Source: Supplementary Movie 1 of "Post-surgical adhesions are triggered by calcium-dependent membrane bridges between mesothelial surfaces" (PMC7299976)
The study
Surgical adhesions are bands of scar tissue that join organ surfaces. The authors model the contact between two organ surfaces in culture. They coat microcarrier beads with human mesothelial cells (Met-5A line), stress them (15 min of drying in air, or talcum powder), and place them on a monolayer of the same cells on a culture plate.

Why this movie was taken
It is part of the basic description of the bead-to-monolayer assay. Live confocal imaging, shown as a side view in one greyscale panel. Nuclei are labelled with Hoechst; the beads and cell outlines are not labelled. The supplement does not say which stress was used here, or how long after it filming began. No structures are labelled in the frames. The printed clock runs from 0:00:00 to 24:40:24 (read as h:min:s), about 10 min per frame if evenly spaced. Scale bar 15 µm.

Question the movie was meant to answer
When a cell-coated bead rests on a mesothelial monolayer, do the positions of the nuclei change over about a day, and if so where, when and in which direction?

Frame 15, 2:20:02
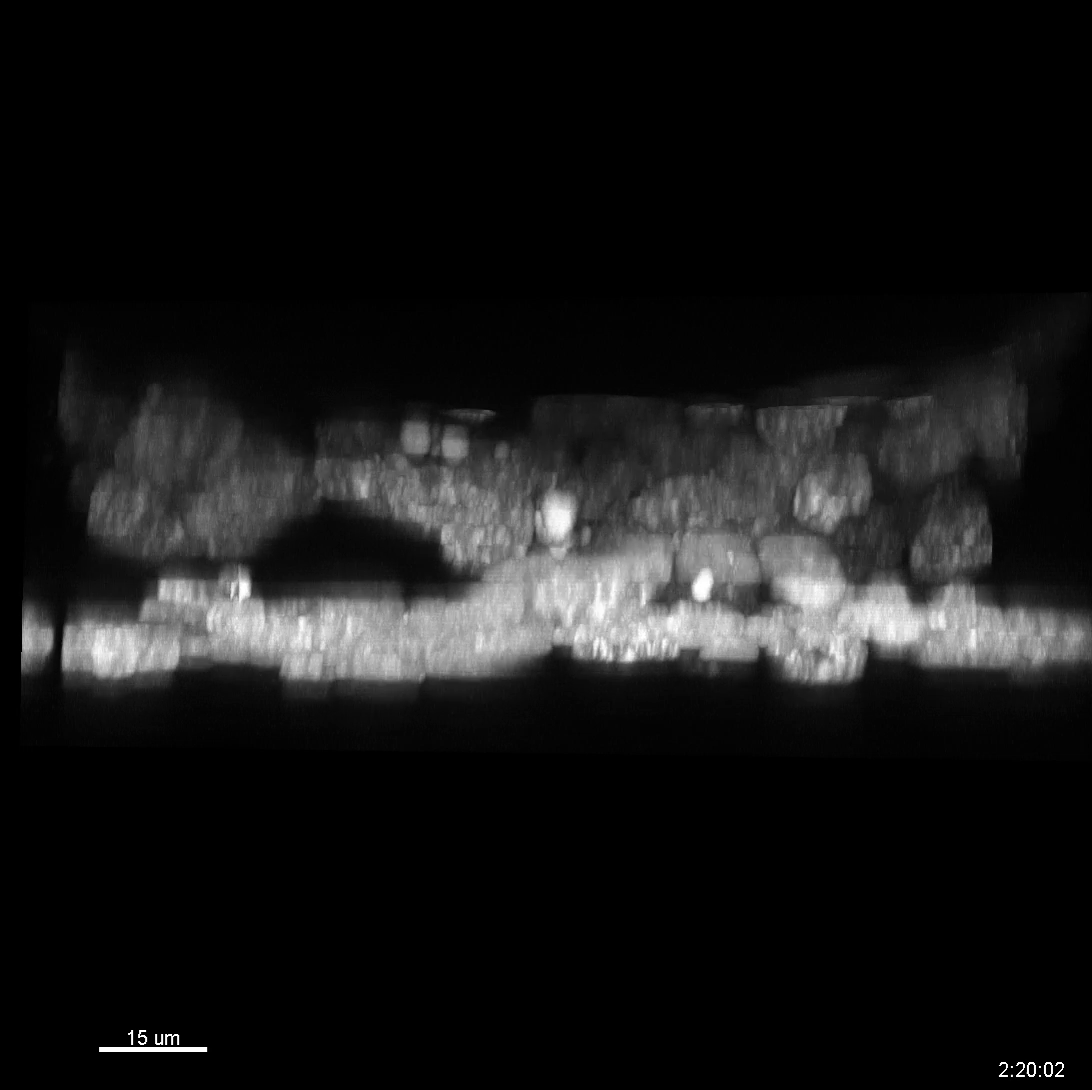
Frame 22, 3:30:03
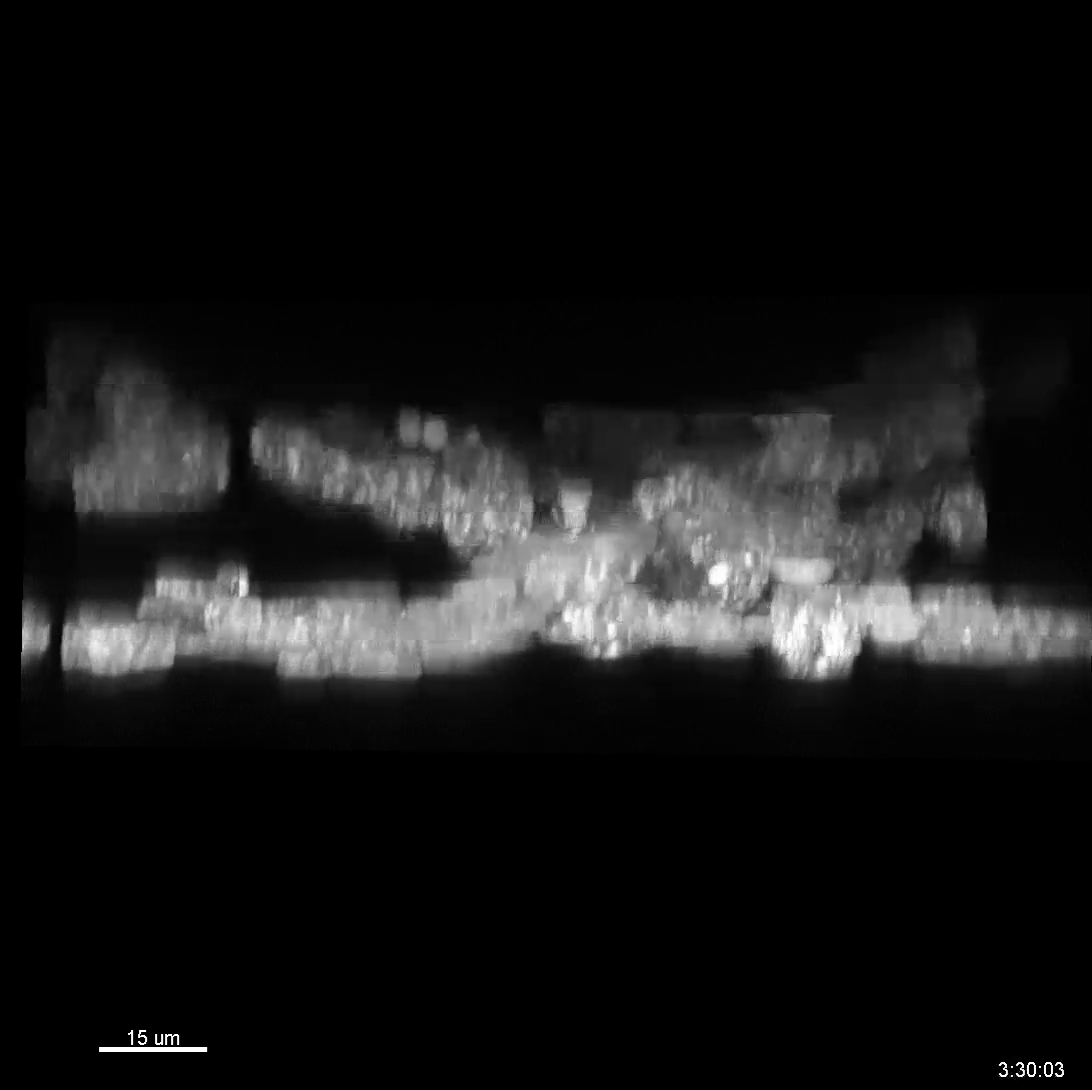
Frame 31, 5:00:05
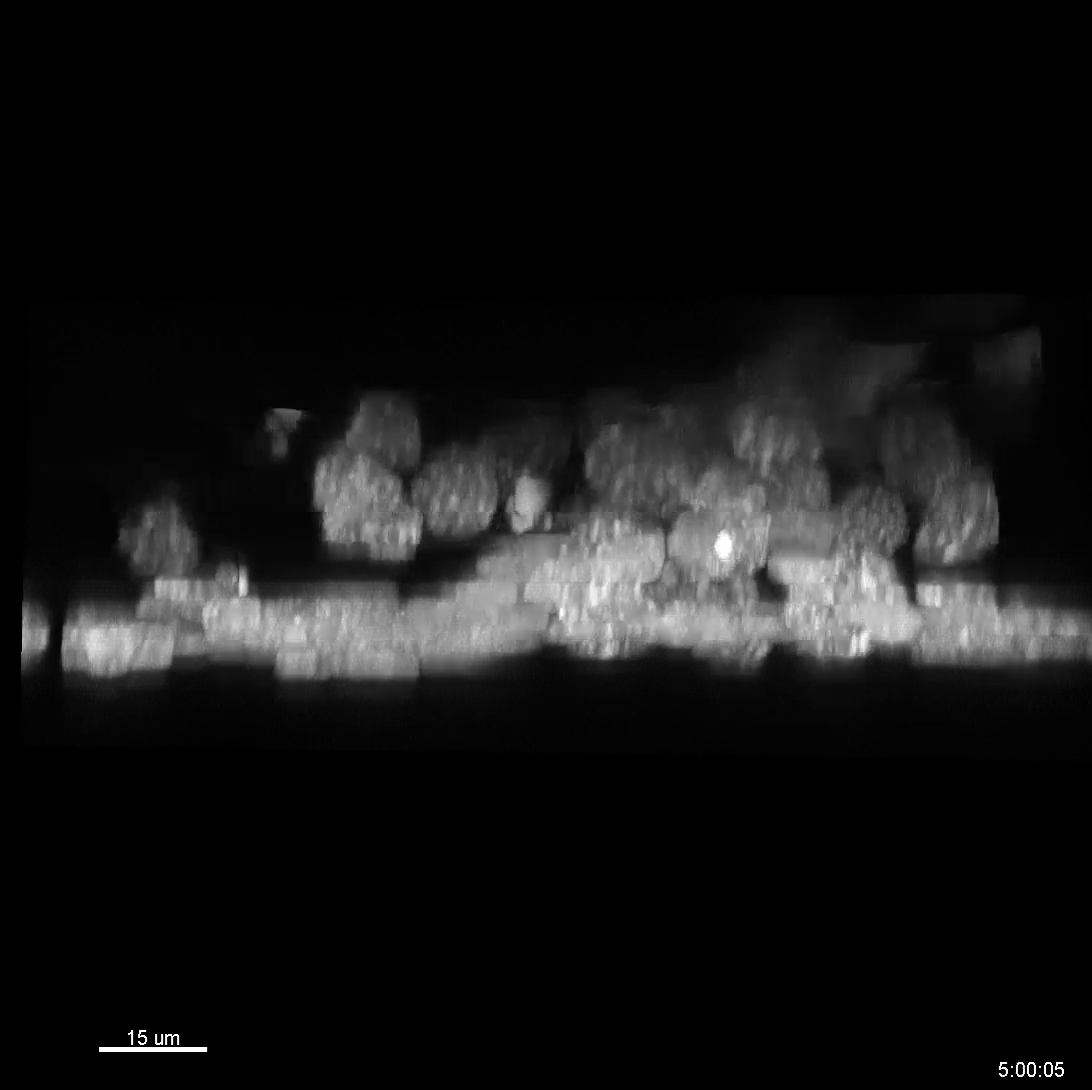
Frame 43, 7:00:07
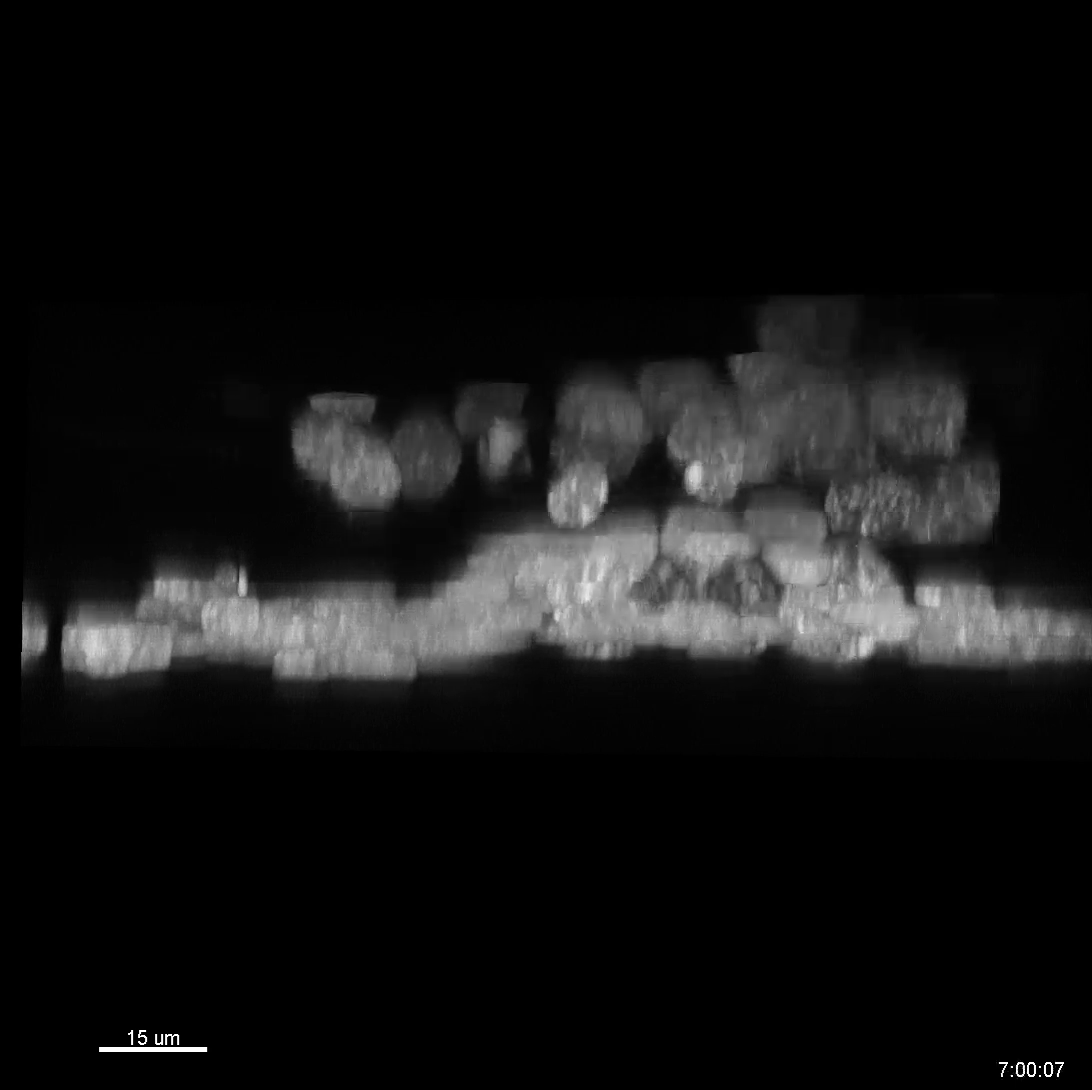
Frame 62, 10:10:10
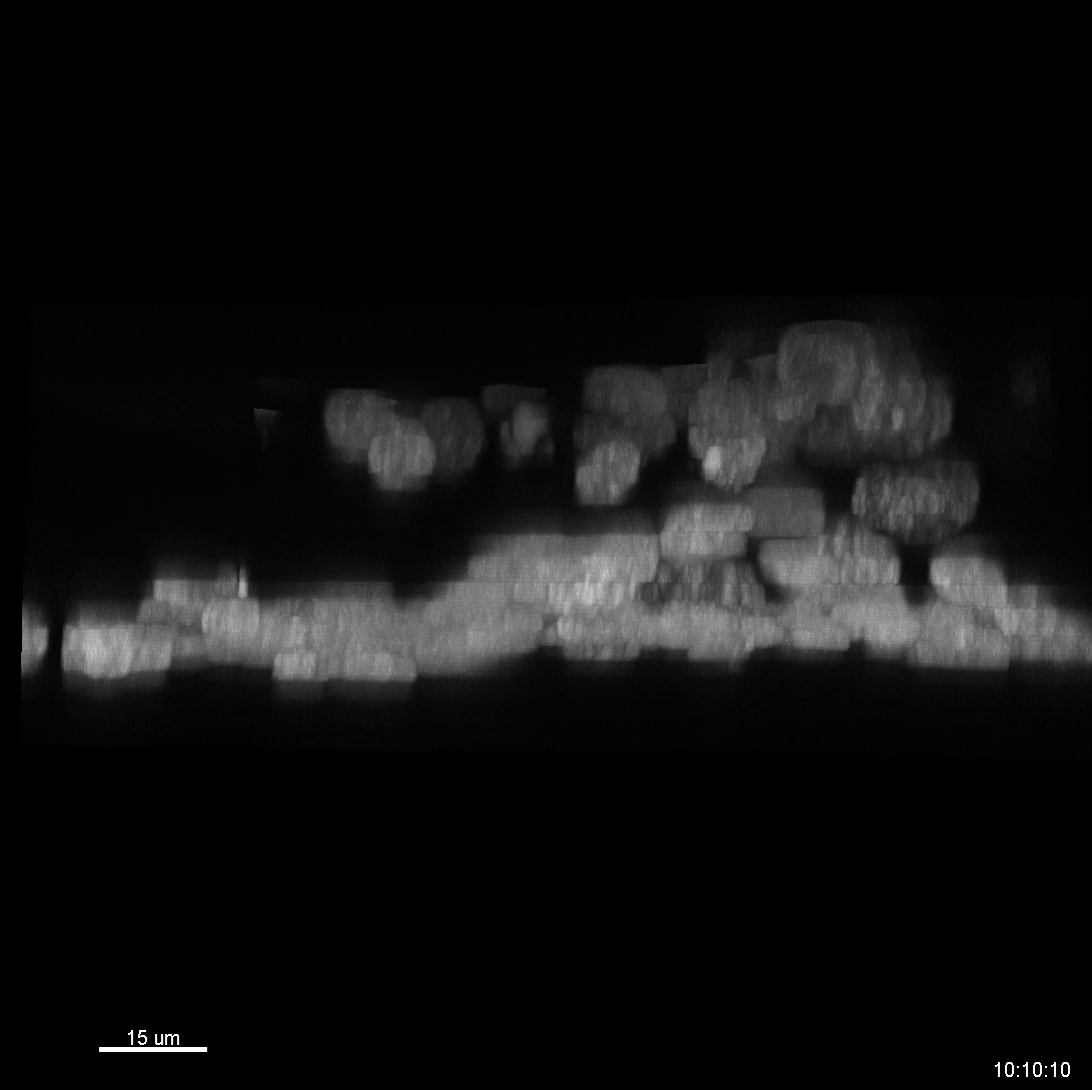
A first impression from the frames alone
A bright speckled nucleus emerges from the mound and leaves with the bead tier. Seen: a tall speckled column in the mound brightens between 5:00 and 5:30, a rounded speckled nucleus sits on its top at 6:20 with similar chromatin still below it, and by 7:00 it hangs clear and stays on the bead side. Inference: it could be a plate cell captured by the bead, a bead cell pulled back out, or one product of a division oriented across the plate whose sister stayed in the mound. This is the best single candidate for exchange between surfaces, but its origin is untraced and two overlapping nuclei could give the same view.

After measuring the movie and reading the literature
Nucleus seeming to change surface rides the bead
One nucleus that seems to rise out of the plate layer and leave with the bead was already moving with the bead about an hour before it stood clear, so the view most likely shows a bead nucleus uncovered as the bead lifted, not a cell changing sides.

What could not be tested comes first. There is no z-stack, no label telling bead from plate cells, and no usable track of this nucleus before frame 32. Its origin is therefore inferred.

The first reader saw a speckled nucleus climb out of the mound of plate cells and leave with the bead nuclei, and asked whether a cell had changed surface. The departure is real, for this one nucleus in this one movie. It stands on the mound at 6:20, hangs clear at 7:00 and ends about 8.5 µm above its position at 5:30.

Its motion is that of the bead. The bead dips between frames 32 and 33, rises, swings up and left at frames 40-43 and partly swings back at 43-45. The nucleus shares the dip, an hour before it 'emerges', with 4 of 5 bead-side objects, and the swing and reversal with 5 of 5. From frame 34 to 43 it moves (-60,-34) px, 2 of 2 bead nuclei (-55,-20) and (-61,-34), and 4 of 6 mound patches stay within 1 px vertically; one moves -6 and one -24, probably a mistrack. So it moves with the bead by about 5:10.

The two hints of division also weaken. The chromatin left 'below' is a separate speckle present from frame 28 that scarcely moves. The column's total signal does not rise between 5:00 and 5:30. Where nuclei overlap, brightness is not their sum, so one can hide another and contact cannot be judged.

Several measurements go the other way. The right lower bead nucleus does not dip. The speckled nucleus rises slowly in frames 34-37. A rigid bead model misses it by 9-22 px before frame 40. A speckle pair in its place at frames 28-31 does not follow the bead. A turning bead, coarse slices or a second nucleus could explain these, but so could a plate cell held until then. Earlier capture stays at about 15%, a bead nucleus merely overlapping at about 75%.

The paper shows this movie in Fig. 1e and reports monolayer cells pulled upwards; the nucleus lies at the crossing of the drawn outlines at 6.5 h and on the carrier side at 9.5 h, without comment. No other movie is a nuclear side view. Searches showed no single-cell exchange between opposed mesothelial surfaces.

Verdict: a real separation, most probably a bead nucleus uncovered by the lifting bead. A 3D track from 4:30 would settle it.

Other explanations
1. Plate cell captured by the bead at or before about frame 32, then carried off: about 15%. For: the speckle pair is not bead-following in frames 28-31; C's early rise is slow; the paper says monolayer cells are pulled up. A firmly held plate cell would also share the bead's later moves, so co-motion does not exclude it. Against: no trace links C to the plate, and C already dips with the bead at 32-33.
2. Bead cell stuck to the mound and pulled back out: about 6%. For: slow early rise. Against: its rise over frames 33-40 (31 px) is within the range of bead nuclei (33, 31, 49, 51; right lower 9). Outlines are unlabelled, so contact cannot be excluded.
3. Division across the plate with the sister left behind: about 2%. Against: the supposed sister is separate from frame 28; no condensed plate or separating pair seen at 10 min sampling; column signal does not rise.
4. Tracking or display error making C's motion itself unreal: about 1%. Mound and bead patches tracked the same way move differently.

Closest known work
Nearest opened: PMC7299976, the source: same movie; reports monolayer cells pulled up; does not discuss this nucleus, its capture or exchange. What is left as new is only the check that the apparent exchange is probably overlap. PMC11186949 (opened): bead-to-bead cell transfer in scale-up, but by enzymatic detachment. PMC8677808 (passages opened): lineage tracing in adhesions according to its abstract; passages read do not address exchange between surfaces. PMC12110144 (not opened; abstract): spheroids push mesothelial cells aside; displacement, not transfer. Searches 26-29, 34, 35 showed no single-cell transfer between opposed mesothelial surfaces in the titles and openings returned.

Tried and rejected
Back-tracing C through frames 31-25 with several template sizes: small templates stay at the mound top, large ones fall to NCC about 0.5; the control bead nucleus tracked the same way holds 0.76-0.62 to frame 30, then is lost, so the negative carries no weight. Summing Hoechst before and after separation: rejected because the projection is not additive and the signal fades. Rigid-body fit of the bead: too loose before frame 40, counted against. Plate-top nucleus as plate anchor: partly contaminated by the bright dot.

